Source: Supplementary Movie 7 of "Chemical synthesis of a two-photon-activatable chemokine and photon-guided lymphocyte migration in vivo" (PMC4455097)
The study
The authors chemically synthesise a light-activatable form of the human chemokine CCL5 (hCCL5), carrying two chemical cages designed to block activity until light removes them. They use it to study how T lymphocytes respond to a local chemokine source, including the role of PI3K.

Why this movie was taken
It is from a single-cell assay. In vitro-activated mouse CD8+ T cells sit on an ICAM-2-coated dish in medium containing hCCL5. A 720-nm two-photon laser focus (about 0.08 µm²) uncages the chemokine at one point, placed beside a polarised cell, roughly midway between its front and back. The red cross marks the current laser focus; the red line that builds up probably shows earlier focus positions, though the caption does not say so. The cell appears in greyscale, apparently by transmitted light. Whether this cell received the PI3K inhibitor wortmannin is not stated. The clock runs from 0:00:00 to 0:05:52 (h:min:s), about 2.7 s per frame. Scale bar 10 µm.

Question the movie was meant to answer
How, if at all, do the cell's shape, protrusions and direction of movement change when active CCL5 is released at its side?

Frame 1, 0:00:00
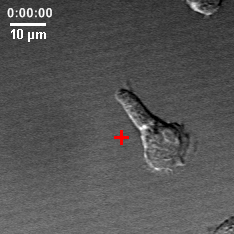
An activated CD8+ T cell crawls by keeping two ends different. In T cells generally, Rac-driven branched actin pushes out a thin, ruffling front, while RhoA and myosin II contract the rear into a uropod; here LFA-1 on the cell can grip the ICAM-2 coat for traction. CCL5 would act through G-protein-coupled receptors, chiefly CCR5, whose Gi signalling can activate PI3K and Rac and bias where actin grows. Caged CCL5 already surrounds the cell but should be largely silent until light frees it, so the laser can create a tiny source from which active chemokine diffuses away.

This cell is already strongly polarised: its broad body carries thin ruffles and veils along the margin facing away from the tail, and a stiff-looking uropod about 12 µm long trails behind, with a fine strand near its tip that is probably a retraction fibre. A single frame cannot show movement, but this shape predicts travel with the ruffled end leading. The focus sits about 6 µm from the smooth flank, near the junction of body and uropod, where no protrusion is evident. The test is whether a side signal can start a new front there, steer the existing one, or fail to override the established axis.

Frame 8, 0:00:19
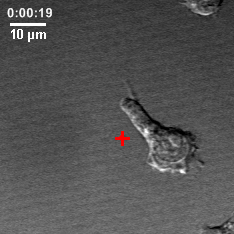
The T cell keeps crawling along its existing axis, so about 19 s beside the laser focus has not yet turned it. The uropod tip has moved about 3 µm toward the body, roughly 9 µm/min, while the body shifts the same way. Probably myosin II contraction pulls the rear in as actin assembly renews the front. The strand behind the tip lengthens while its far end stays nearly still, which supports the earlier reading of a retraction fibre still stuck to the coat.

At the front, the broad veils farthest from the focus give way to small, spiky ruffles, and a rounded outline, probably the nucleus, becomes clearer behind a thin leading rim. From about 13 s a small point persists at the front corner on the focus side. It could be an early bias of actin toward CCL5, but ordinary ruffling explains it equally well. The flank nearest the focus remains smooth, with no new front.

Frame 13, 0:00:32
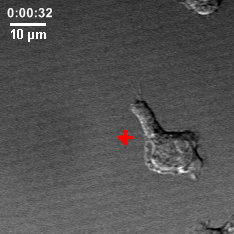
The T cell is now protruding from its side toward the chemokine source without giving up its old front. The flank had been drifting away from the focus; between about 0:21 and 0:24 it reverses. The front corner nearest the focus rounds out, and by 27 to 32 s a thin rim runs from there along the flank almost to the uropod junction. That edge gains 1 to 2 µm toward the focus while the probable nucleus keeps drifting the other way, so the rim reflects new protrusion rather than whole-cell drift. The focus is nudged about 1 µm toward the flank from 0:19, just before the reversal, so a nearer source may have helped.

This rim is probably a lamellipodium in which uncaged CCL5, acting through Gi-coupled receptors, raises Rac activity and branched actin assembly. The earlier corner point may have been its start, although chance sideways spread of the existing front is still possible. A veil and a small knob also grow at the front corner farther from the focus, so the two sites may be competing.

Meanwhile the uropod tip advances about 3 µm and the uropod bends relative to the body, as continued rear retraction would produce. Its trailing strand thins and splits into two fainter ones, which suggests that membrane is being drawn back from a contact that is starting to give way.

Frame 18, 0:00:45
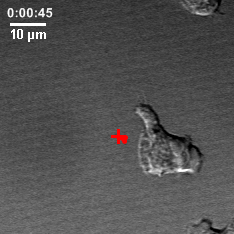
The T cell's side protrusion is becoming a second front, while the original front stalls. The lamellipodium facing the chemokine advances another 1.7 µm or so in 13 s, about 8 µm/min, and spreads back along the flank onto the uropod base. This persistence favours sustained actin assembly driven by local CCL5 signalling over a passing ruffle, though a spontaneous turn remains possible. The laser focus has been stepped about 2 µm away, so the source stays 5 to 6 µm ahead of the advancing edge.

The old leading margin gains almost nothing and carries only small ruffles. At its far corner the knob disappears, but a rounded veil persists, so protrusion opposite the source is not suppressed. The two sides may be competing for Rac activity or actin, with membrane tension stretched between them.

The uropod tip moves only about 1.4 µm, slower than before, and its free stalk shortens as the lamellipodium broadens its base. The rear is still distinct, so the cell is adding a front before rebuilding its whole axis.

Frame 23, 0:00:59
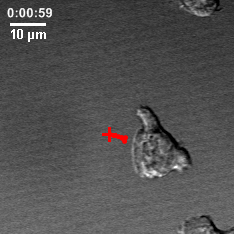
The T cell is now turning by giving up its side away from the chemokine while the side facing it keeps advancing. The lamellipodium gains another 1.8 µm or so, still about 8 µm/min, as the focus is stepped ahead of it. The far corner draws in about 3 µm; its rounded veil shrinks into a compact lobe, and the old leading margin beside it becomes concave, as if pulled taut.

Protrusion opposite the source is therefore being lost, after the lamellipodium was established. The new front may be winning the competition for Rac activity or actin, with higher membrane tension or myosin II contraction closing the other side. In neutrophil-like cells split between two fronts, stretching between them appears to weaken each until one retracts (PMC10150694). The frames cannot say which applies here.

The granular cell interior also shifts toward the source, so the body is beginning to follow. The uropod tip moves only about 0.6 µm, and its trailing strand has faded almost from view. It keeps its shape and lies crosswise to the new front, so the rear has yet to realign.

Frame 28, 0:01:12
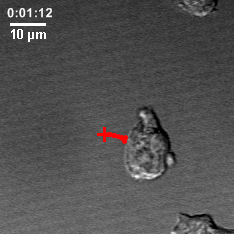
The T cell is now moving its body toward the chemokine by coupling a steady new front to retraction of its opposite side. The lamellipodium gains about 2 µm in 13 s, roughly 10 µm/min, and reaches the first marked laser position while the focus stays nearly 6 µm ahead. The far corner withdraws about twice as far, leaving only a small knob. This cannot be simple drift, because the cell narrows across the new axis.

The old leading margin changes from concave to gently rounded as the lobe beside it is absorbed, but it barely advances. Myosin II contraction and detachment of LFA-1 adhesions probably pull that corner in, freeing membrane and cytoplasm for the new front.

The uropod tip shifts slightly away from the source, by less than 1 µm, as its base moves with the body and its free stalk shortens. This may be the rear starting to pivot, but the uropod persists and still lies largely crosswise to the new front.

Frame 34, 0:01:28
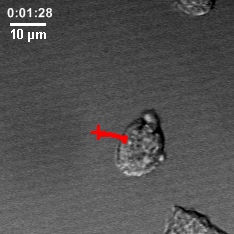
The T cell is now rotating its rear as well as extending a new front, so the whole polarity axis is starting to swing toward the chemokine. The lamellipodium gains about 2.5 µm in 16 s, still near 9 µm/min, and passes the first marked laser positions while the focus is moved ahead. The opposite flank follows by nearly 2 µm, so the cell is travelling rather than narrowing, and the far knob shrinks as it is carried along.

The uropod tip swings about 2 µm away from the source as the body moves toward it, which strengthens the earlier hint of pivoting. Its free stalk shortens into a blunt stub on the trailing side. Myosin II contraction and forward cortical flow probably feed this reshaping, with the old uropod reoriented rather than replaced; a passive swing about a remaining adhesion is also possible.

The old leading margin draws back about 1 µm, consistent with actin assembly favouring the CCL5-facing side, though it still carries small ruffles.

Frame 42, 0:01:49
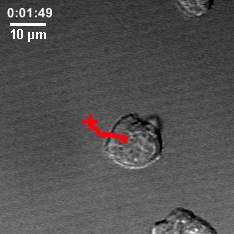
The T cell is turning past its first right-angle response and extending its front toward its old rear, following the redirected chemokine source. The focus moves nearly 4 µm, outward and toward the former uropod side. By 1:39 the lamellipodium bulges near the uropod base, and by 1:47 a clear notch separates them. The CCL5-facing edge gains about 4 µm in 21 s, near 11 µm/min, so the front speeds up as it bends. Extension after redirection favours continued gradient reading, probably through local Gi-driven actin assembly, over one spontaneous turn.

The cell shortens along its old axis and widens along the new one, becoming almost round. Its old leading margin withdraws about 2 µm and smooths, while the uropod shrinks to a stub on the trailing side. Cortical contraction probably recycles both old ends, although the trailing flank follows by less than 1 µm, so rear retraction lags. The far knob flattens into the margin.

A neighbouring cell also reshapes without a focus beside it, so spontaneous motility still contributes to the background.

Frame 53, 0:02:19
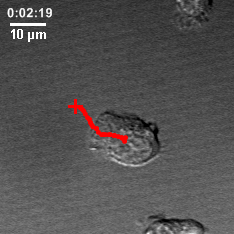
The T cell has nearly completed its turn and is re-elongating with its front toward the chemokine. The focus steps about 6 µm outward and toward the former rear. The lobe nearest it advances about 5 µm in 30 s, roughly 10 µm/min, and fills the notch beside the uropod base. This continued tracking again favours gradient reading over a random turn.

The front is still broad: a thin veil also spreads at its corner farther from the redirected source and leaves a small spike there. Actin assembly is therefore biased toward CCL5, not confined to one point.

The trailing flank moves up by under 1 µm, so the cell lengthens because its rear lags. Fine strands, probably retraction fibres, now show there, suggesting a new rear is detaching. The old uropod shrinks to a knob that shifts about 3 µm along this side, consistent with cortical flow carrying it rearward.

Both neighbours also extend veils; spontaneous motility or dilute CCL5 could explain this.

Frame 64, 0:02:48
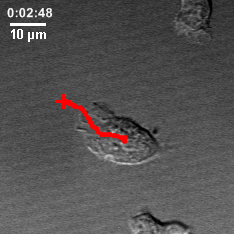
The T cell has rebuilt its front-rear axis toward the chemokine and is elongating along it. As the focus steps about 3.5 µm farther out, the leading edge gains roughly 4 µm in 29 s, near 8 µm/min, while the rear end barely moves, so the cell stretches to about 24 µm. The front divides into thin, spiky veils, the largest reaching out on the source side. Its corner farther from the source extends a ridge until about 2:37, then stalls and draws back slightly, so protrusion is being refined toward CCL5, probably by local Rac-driven actin assembly.

The rounded trailing side tapers to a point, as expected if myosin II contraction narrows the rear; a full new uropod is not yet evident. The strands there now reach about 1 µm farther out although the margin hardly moves. A retraction fibre should keep its far end fixed, so some strands may be growing outward like filopodia, or simply coming into focus.

The old uropod's knob stays almost still as the margin withdraws, leaving a small gap. It now looks shed or held by an unseen tether, weakening my cortical-flow reading.

Both neighbours also advance, so background motility continues.

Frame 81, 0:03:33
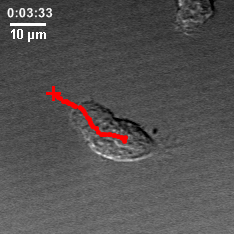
The T cell stays aligned with the chemokine, but its steady chase breaks into a pause, a burst and another pause. The ragged veils at the front merge into a continuous rim by about 2:56, and the leading edge then barely advances until roughly 3:06. It gains 2 to 3 µm in the next 20 s, near 7 µm/min and not far below its earlier speed, before stopping again by about 3:28. The focus moves out another 3 to 4 µm over the whole interval. A weaker local CCL5 signal could explain the pauses, as could rear adhesion, receptor desensitisation or the normal rhythm of crawling.

The renewed front is a lobe narrower than the body, aimed at the source and set off by an indentation on one flank. Actin assembly is probably concentrating there while the cortex restrains the sides.

The rear moves up by only 0.5 to 1 µm, and no distinct uropod stalk has formed. Its strands lengthen into a fan, mainly because their far ends shift about 2 µm outward. That is hard to explain by retraction alone; outgrowth of thin, filopodium-like processes or strands coming into focus would fit. The old knob stays put as its gap widens, strengthening the shed or tethered reading.

One neighbour crawls out of view, away from the source, so attraction is not uniform across the dish.

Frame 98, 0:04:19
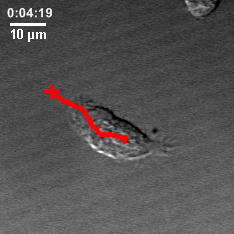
The T cell keeps its axis toward the chemokine but has almost stopped travelling. Over 46 s the main leading edge gains no clear ground, and parts of it draw back slightly, while spiky veils come and go at the front corner nearest the source, reaching about 2 µm farther by the end. Actin probably still assembles there, but without firm attachment or enough traction to carry the body forward. The focus moves less than 1 µm and stays about 7 µm ahead, so a steady or falling CCL5 signal, receptor desensitisation or rear drag could each contribute.

The body narrows by 1 to 2 µm and its flanks tighten, smoothing the indentation. The rear draws in about 1 µm, and the far ends of its fan of strands stop spreading and begin to follow by a similar distance. Myosin II contraction is probably still working against rear adhesions, some of which may be slipping.

The remaining neighbour withdraws its ruffled near edge by nearly 5 µm, moving away from the source, which makes a dish-wide loss of motility an unlikely cause of this stall.

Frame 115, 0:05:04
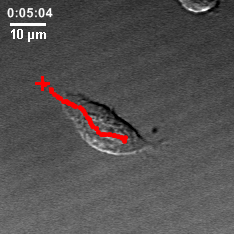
The T cell breaks out of its stall and advances again toward the chemokine, so the pause was temporary and complete loss of responsiveness is an unlikely explanation for it. The leading edge gains 2 to 3 µm, nearly all of it after 4:35, so it moves at about 6 µm/min while the burst lasts. Advance resumes before the focus makes its main step, roughly 3 µm outward between 4:53 and 4:59, so that step did not trigger it. Better front adhesion, rear release or CCL5 built up around a nearly fixed source could have.

The broad front narrows to a blunt wedge, and granular cytoplasm moves in behind it, which suggests that actin protrusion is again coupled to forward flow of the body. A small spike, visible on one flank from about 4:29, shrinks again without becoming a competing front.

The rear moves up by 1 to 1.5 µm and tapers further, while its fan of strands thins and their far ends pull in about as far. Some adhesions have probably let go under myosin II contraction, though the tail still lags the front.

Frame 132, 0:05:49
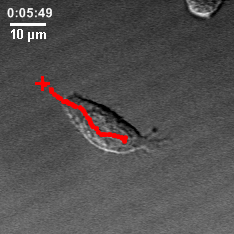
The T cell stalls again while keeping its axis toward the chemokine, so its late chase alternates between advance and pause. The leading edge gains no clear ground in 45 s, and the thin veil at its front corner draws back slightly. The focus stays fixed, about 7 µm ahead. A nearby, unmoving source is therefore not enough for steady travel; limited front traction, rear drag or receptor desensitisation could each contribute.

The rear still draws in about 1 µm, probably by myosin II contraction. It becomes blunter as retraction fibres splay from its corners, which suggests several adhesions resist release. One strand now visibly runs to the old uropod's knob, favouring the tethered reading over a shed fragment.

The flank's small spike disappears by about 5:20 and no rival front replaces it. Polarity thus outlasts forward movement: the cell has reoriented fully, but without a clear new uropod stalk. A neighbour edges further into view, so other cells remain motile.

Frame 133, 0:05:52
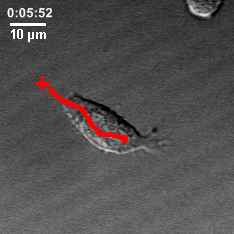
The T cell does not visibly change in these last 3 s: its front, flanks and rear hold their places while the focus stays about 7 µm ahead. At the earlier 9 µm/min the front would have gained only about 0.4 µm, so this interval alone cannot show whether the stall is ending. The strands at the rear, including the one toward the old uropod's knob, differ only within frame-to-frame flicker, so no adhesion can be said to have let go.

The movie therefore ends with the cell still polarised toward the chemokine. A side source was followed by a new front there, then loss of the old front and uropod, and repeated tracking of the moved focus makes chance turning unlikely. Local CCL5 signalling to Rac and actin is the probable cause, but this one cell, with its wortmannin status unstated, cannot show whether PI3K is needed.

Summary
A T cell crawls by keeping an actin-driven front and a myosin-contracted rear; in other work, CCL5 receptors act through Gi to bias where actin grows. This CD8+ T cell starts polarised, with ruffles opposite a long uropod, and keeps its axis for about 20 s. At 0:21–0:24 the flank facing the laser focus reverses its drift and extends a probable lamellipodium, clear by 0:32, which advances near 8–9 µm/min. The old front stalls by 0:45, and the far corner retracts by 0:59–1:12. The uropod swings and shrinks to a stub by 1:49, when the cell is nearly round. As the focus moves outward and toward the former rear, the front bends after it, briefly reaching about 11 µm/min, and by 2:48 the cell has re-elongated along a new axis. Travel then becomes stop-and-go: bursts of 2–3 µm at about 6–7 µm/min (from 3:06 and 4:35) separate pauses near 3:00, from about 3:28 to 4:35, and after 5:04, while polarity holds. A fan of fine strands marks the rear, but no clear new uropod stalk forms by 5:52.

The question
The cell makes a new front at its stimulated side, dismantles its old front and uropod, rounds up, then re-elongates and moves toward the source. The movie clearly shows these changes in this cell: compare 0:00:00 (old axis), 0:00:32–0:00:59 (side protrusion, then far-corner loss), 0:01:49 (rounding) and 0:02:48–0:05:52 (new axis). It only partly answers whether active CCL5 caused them. Tracking of the redirected focus at 1:25–2:19 argues against chance, but the focus was moved by hand or program as the cell moved, including about 1 µm toward the flank just before the first response, and there is no laser-only control here. Nor is this the only possible outcome: in the same paper's companion movies, one cell extends its existing front into a U-turn (Movie 8) and another stays uncommitted for minutes beside the focus (Movie 9). One cell with unstated wortmannin status cannot reveal PI3K's role.

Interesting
First, the side front is established before the far corner retracts. The new front may win by competing for Rac activity or actin, or by raising membrane tension; in neutrophil-like cells with two fronts, stretching appears to mediate the competition (PMC10150694). The order is fairly certain, the mechanism is not. Imaging Rac, myosin and tension reporters together during uncaging would test it.

Second, polarity outlasts movement: the cell pauses with the focus still about 7 µm ahead, and resumes after 4:35, before the focus makes its main step at 4:53–4:59. Rear adhesion, receptor desensitisation or a weaker signal could explain this. The pauses are clear, the cause is a guess. Varying ICAM-2 density, using receptors that resist desensitisation, and measuring free CCL5 would separate these.

Third, the rear leaves things behind that are not simple retraction fibres. The far ends of its strands spread 2–3 µm outward between about 2:05 and 3:33 before drawing in again, so some may be filopodium-like outgrowths, unless they only came into focus. A knob from the old uropod, separated by a gap from about 2:43, never moves, and a strand to it is clear from about 5:22. A retained, adherent piece of uropod membrane is likely; a migrasome is less so, since those are reported to take hours to form (PMC11473597). I am moderately sure the knob is tethered and unsure of its identity. Membrane, LFA-1, actin and tetraspanin labels, followed for longer, would help.

